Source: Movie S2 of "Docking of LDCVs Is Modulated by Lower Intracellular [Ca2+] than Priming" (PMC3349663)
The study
The authors hold cultured bovine adrenal chromaffin cells at set free intracellular calcium levels through a whole-cell patch pipette, and use TIRF microscopy to follow large dense core vesicles (LDCVs) close to the plasma membrane, to test how calcium affects the steps before fusion.

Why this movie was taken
It is an example cell held at about 650 nM free calcium; a companion movie shows one at about 80 nM. LDCVs are labelled with neuropeptide Y fused to mCherry and appear as bright spots on a dark background. Only the cell's footprint, within a few hundred nanometres of the coverslip, is lit (penetration depth about 226 nm), so a spot's brightness depends on its label content and its distance from the membrane. Imaging began after 2 min of loading; the depolarising stimulus came after imaging. Single panel, no clock. Recorded at 10 Hz for 2 min, played at 50 Hz; the file may not contain every recorded frame. The caption gives the scale bar as 2 µm, but the stated 160 nm pixel size would make it nearer 5 µm, so scale is uncertain.

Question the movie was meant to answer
At this calcium level, how do labelled vesicles move near the membrane, and how long does each stay visible?

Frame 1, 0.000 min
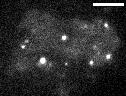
The chromaffin cell stores catecholamines and peptides in LDCVs and releases them when calcium triggers SNARE-driven fusion. A vesicle must first cross the cortical actin mesh, tether at the plasma membrane, dock, and be primed by factors such as Munc18 and Munc13. In earlier work on these cells, submicromolar calcium enlarged the releasable pool, whereas rapid fusion needed several micromolar or more. Holding calcium near 650 nM through the pipette, with no depolarisation yet, therefore probes mainly the preparatory steps: whether vesicles arrive, stay tethered, wander or leave. Some slow fusion remains possible at this level.

After two minutes of loading, the footprint holds roughly seven distinct NPY-mCherry vesicles, scattered over the adherent membrane, with a few fainter spots that are probably vesicles deeper in the evanescent field or carrying less cargo. One spot is much larger and brighter than the rest; it could be a heavily loaded granule, several clustered vesicles or another NPY-containing compartment. The diffuse haze across the footprint probably comes from out-of-focus label and autofluorescence. Only labelled vesicles show, so the true number at the membrane may be higher. One frame cannot separate docked vesicles from passing ones; their mobility and dwell times will.

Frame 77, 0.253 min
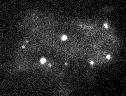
The main vesicles are held at the membrane rather than roaming: over about 15 s, all seven distinct LDCVs keep nearly the same positions, with only small jitter. Such confinement fits tethering or docking through SNARE-associated proteins, though trapping in the cortical actin mesh could look the same.

Their brightness changes individually. The central vesicle brightens over the first several seconds and then stays bright, probably because it settles closer to the membrane; in this evanescent field, moving roughly 100 nm inward would raise its signal about 1.5-fold. A second vesicle joining it is also possible. The outer vesicle of the left-hand pair flickers: it loses more than half its signal at about 6 s, recovers within 2 s, and is dim again at the end. Because the change reverses, bleaching cannot explain it; a brief change in depth is more likely. Its neighbours do not dim with it, which argues against focus drift.

Fainter vesicles are less stable: one beside the largest spot becomes clearer while another on the right fades, suggesting shifts in depth. No bright vesicle vanishes, so 650 nM calcium has not visibly driven these to full fusion.

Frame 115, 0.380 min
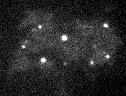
The cell delivers a new LDCV to its membrane. In the upper left of the footprint, where only a barely detectable trace had been present for a second or two, a vesicle becomes bright within about 0.4 s and is still in the same place 2 s later. With no visible sideways approach, it probably came from deeper cytoplasm, through or around the cortical actin, and was caught on arrival. Fusion is a less likely cause, because mCherry is fairly insensitive to pH and the spot stays compact. Whether this vesicle is stably docked or only visiting depends on how long it remains.

The largest NPY-mCherry structure shrinks and dims gradually over the interval, and its faint neighbour fades from view. Slow retreat, or clustered vesicles separating, fits better than sudden cargo release; bleaching may contribute, though the central vesicle stays bright. The outer vesicle of the left-hand pair brightens again within about 2 s, another reversible change that fits movement in depth. The other main vesicles remain confined.

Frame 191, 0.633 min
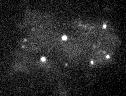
The vesicle that had just arrived proves to be a short visitor. The upper-left LDCV holds its place for about 3 s more and then fades over roughly 1.5 s, after a total stay of about 6 s. It was therefore probably tethered briefly without becoming stably docked, then returned to deeper cytoplasm. The gradual fade, with no spreading haze around the site, favours retreat; in earlier TIRF work on bovine chromaffin cells, fusion was scored as a loss within 200 ms, often with a cloud of released NPY (PMC1876815). A slow fusion of so dim a vesicle cannot be excluded.

The left-hand pair behaves differently. The outer vesicle stays bright for most of the interval, then dims abruptly within the last 2.6 s, leaving a weak spot in the same place. Its inner neighbour fades from view and later returns, which suggests reversible changes in depth.

At the upper right, the elongated NPY-mCherry structure turns, brightens, and then loses nearly half its signal within about 3 s, becoming more compact, perhaps as one of several unresolved granules moves deeper. The central, lower-left and two lower-right vesicles persist nearly in place, so at 650 nM calcium long-held and transient vesicles coexist.

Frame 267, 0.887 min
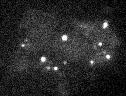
The cell is now adding LDCVs to its membrane faster than it visibly loses them, and they arrive in different ways. On the right, a vesicle is only a faint, unsteady trace for about the first 6 s, then brightens roughly threefold over about 4 s almost in place, as if drawn inward through cortical actin toward a tether. Below the lower-left vesicle, another goes from barely detectable to bright in about 1.6 s and then holds its site for the remaining 3.6 s. This suggests quick delivery followed by capture. A dimmer neighbour brightens about threefold over the whole interval while shifting slightly away from the lower-left vesicle, so it too is probably approaching the membrane, only more slowly.

The upper-right NPY-mCherry structure enlarges and brightens again, so its earlier shrinkage was not simply cargo release or bleaching; granules probably regrouped or moved closer. The outer vesicle of the left-hand pair flickers and largely recovers, favouring depth changes over fusion, while its faint inner partner dims and partly returns. Late in the interval a third faint vesicle appears on the cell-ward side of the outer one. Whether the newcomers become equally stable remains open.

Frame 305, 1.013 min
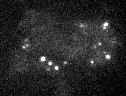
The cell exocytoses its most prominent resident LDCV, spontaneously and without a depolarising stimulus. The central vesicle, held almost in place for about 56 s, shrinks over roughly 2 s to a dimmer, still compact spot. Within the next 0.4 s, at 0.940 min, that spot collapses into a diffuse NPY-mCherry cloud about seven times its width, centred on the same site and almost gone 0.4 s later. A sudden loss with a spreading cloud is the signature of cargo release in such recordings (PMC1876815), and mere retreat would leave no cloud. The cloud carries at least as much signal as the dimmed spot, so the preceding dimming was probably a small change in depth rather than a leak, though a narrow fusion pore could contribute. In stimulated chromaffin cells most fusing vesicles were long-term residents (PMC2444019); this one fits that pattern, and shows that 650 nM calcium can carry a vesicle to fusion.

Delivery continues meanwhile. Beside the lower-left vesicle, a new LDCV brightens over about 5 s almost in place, suggesting gradual capture, as its dim neighbour fades. The earlier newcomer there has now stayed about 11 s. At the left, the outer vesicle nearly vanishes and returns slightly displaced, while the third vesicle closes in on it and brightens; the faint inner one stays put. The upper-right structure resolves into two spots, supporting clustered granules.

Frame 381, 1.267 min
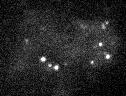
The cell now visibly loses more LDCVs from its membrane than it gains, and neighbouring vesicles can leave together. At the left edge, the vesicle that recently moved in beside the outer one brightens to match it by about 4-5 s. The two then swing into line, nearly merge into one elongated spot, and fade together over about 3 s; the fainter original neighbour beside them stays almost unchanged. Such coordinated behaviour suggests that those two shared an actin or tethering attachment and retreated as a unit. The slow fade without a spreading cloud makes fusion less likely, but a cloud from such dim vesicles would be hard to see.

The upper-right structure loses its bright granule over about 3 s, again without a cloud, and resolves into three dimmer spots, strengthening the view that it is a cluster whose members move in depth. The small vesicle between the lower-left and lower-right groups, present since the start, dims to about half.

Beside the lower-left vesicle, the newest arrival stays anchored for most of the interval, then dims and shifts by less than its own width toward its neighbour, perhaps loosening its tether. That neighbour has now stayed about 26 s, so some newcomers are held stably. The slowly arriving right-hand vesicle brightens further, consistent with a closer approach to the membrane.

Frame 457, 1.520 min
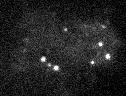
The cell recruits another LDCV while most anchored vesicles hold their places. In the upper middle of the footprint, a vesicle emerges by about 5 s, then brightens gradually over 10 s. It drifts slowly toward the cell's lower groups and slows by about 11 s, so it is probably approaching through cortical actin and being caught; whether it has docked is unclear.

The small vesicle beside the lower-left one regains brightness within 2.6 s, holds it for about 8 s, then dims stepwise. The previous dimming was therefore reversible, not a clear sign of tether failure. Such swings suggest a flexible attachment changing its depth, with fusion less likely because a compact spot remains. Its brighter neighbour, also a newcomer, has now stayed about 40 s, and the right-hand newcomer remains bright as well.

The two left-hand vesicles that faded together do not return for 15 s, so that was a lasting departure; their faint original neighbour weakens but is still intermittently detectable. The small vesicle between the lower-left and lower-right groups fades from view by about 5 s, after roughly 80 s at one site. The upper-right cluster also dwindles, leaving one faint spot. At 650 nM calcium, capture is continuing, but holding strength differs between vesicles.

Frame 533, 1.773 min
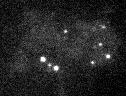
The cell mostly retains its LDCVs over these 15 s, and the upper-middle newcomer continues to approach. It creeps slightly toward the lower vesicles for about 8 s, then pauses and stays compact and somewhat brighter. This stepwise advance probably reflects passage through cortical actin or a change of tether; a pause of a few seconds does not yet show stable docking.

The small vesicle between the two bright lower-left ones nearly fades and recovers more than once, each swing taking a few seconds, without moving away, supporting a loose attachment with changing depth. Its bright lower neighbour, also a newcomer, has now stayed about 57 s, so stable capture can follow arrival at 650 nM calcium.

The right-hand newcomer, bright for most of the interval, weakens by about a third within the last 2.6 s but remains compact in place. Partial retreat is more likely than full fusion. At the left edge, the faint neighbour of the two departed vesicles sharpens for a few seconds, shifts slightly and is gone by about 8 s. It is probably the original inner vesicle, detectable on and off since the start and now finally leaving, though a new vesicle approaching without capture would look similar.

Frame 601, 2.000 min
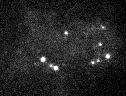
The cell ends the recording still bringing LDCVs to a membrane where most residents stay put. Between the two lower-right vesicles, a new one is only a faint smear beside the smaller vesicle by about 7 s. It is clear by 11 s and then shifts slightly away, so its attachment is probably still loose, or it is splitting from an unresolved neighbour.

The upper-middle newcomer creeps onward for about 6 s before nearly stopping. Since it first appeared it has advanced about 0.9 µm, taking the stated pixel size, toward the site where the central vesicle fused a minute earlier. A very faint spot now shows at that site itself, perhaps another vesicle deeper in the field, so the vacated spot may be attracting new ones. The small vesicle in the lower-left group dims, recovers by about 7 s, then slips toward its bright neighbour without leaving, again suggesting a flexible tether. The right-hand newcomer fluctuates in place, so its earlier weakening was not departure.

The lower-left and two lower-right vesicles have apparently lasted all 2 min, and two newcomers more than 70 s, against about 6 s for the upper-left visitor. At 650 nM calcium, this cell combines continuing delivery with widely varying retention; only comparison with 80 nM can show what calcium changes.

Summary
At about 650 nM calcium, the chromaffin cell keeps a modest LDCV population at its membrane by balancing delivery, retention, retreat and at least one fusion. About eight distinct NPY-mCherry spots are present at the start and nine at the end, but many are different vesicles. The lower-left vesicle and two lower-right ones apparently stay throughout. An upper-left visitor arrives at 0.35 min and leaves after about 6 s. Newcomers settle on the right and beside the lower-left vesicle around 0.8–1.0 min, then in the upper middle from about 1.33 min. The central vesicle fuses at 0.940 min, collapsing into a brief cloud of released NPY. The outer left-hand vesicle and a later arrival beside it fade together by about 1.26 min, their fainter original neighbour goes by about 1.65 min, and the upper-right cluster dwindles. The small vesicle between the lower-left and lower-right groups is lost near 1.33 min.

The cortical actin mesh and SNARE-associated tethers probably set the confinement, but neither is labelled. No comparable cloud accompanies any other loss, and several of the vesicles fade over seconds, so retreat is their likelier fate. Clouds from dim vesicles could have been missed.

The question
The movie answers partly. Most visible LDCVs jitter around fixed sites, changing brightness more than position. The main drift is the upper-middle newcomer's slow creep of about 0.9 µm at the stated pixel size (1.33 to 2.0 min).

Visibility ranges from about 6 s (upper-left visitor) to the whole 2 min (lower-left and two lower-right vesicles). The central vesicle stays at least 56 s before fusing; the right-hand and lower-left newcomers last more than 70 s. Residents present at the start or end give only minimum times, and very brief or dim visits may be missed. In the companion 80 nM cell, tracked spots end farther from where they began (typically 2–3 pixels, against about 1 here), whereas the difference in dwell time depends on how faint a spot is counted. One cell each cannot establish calcium's effect; that needs many vesicles in many cells.

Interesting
A long-held vesicle fuses without depolarisation (0.940 min): it dims for about 2 s, then within 0.4 s becomes a cloud about seven times its width. Confidence in fusion is high; the cause of the preceding dimming is uncertain. A pH-sensitive cargo or capacitance recording at full rate could tell a narrow fusion pore from a shift in depth, and counting such events at 80 and 650 nM would test whether calcium drives them.

Newcomers gather beside residents. The lower-left group becomes a row of three, and the upper-middle newcomer creeps toward the site of the central fusion, where a faint spot also appears late. Capture sites may be reused, perhaps at syntaxin clusters or actin gaps. Confidence is low to moderate; map arrivals against chance in many cells with syntaxin or actin labelled.

Some held vesicles dim and recover repeatedly, notably the small lower-left one (1.24–2.0 min) and the outer left-hand one before 1.0 min. A flexible tether allowing depth changes is plausible, with moderate confidence in reversible dimming but less in its cause. Two-angle TIRF with a membrane reference could test it.

At the left edge, a vesicle moves in beside the outer one around 0.8–1.1 min, aligns with it, and the two fade together near 1.25 min while a third neighbour stays. Shared cytoskeletal attachment could explain this, but confidence is low from one event; labelled actin would test it.

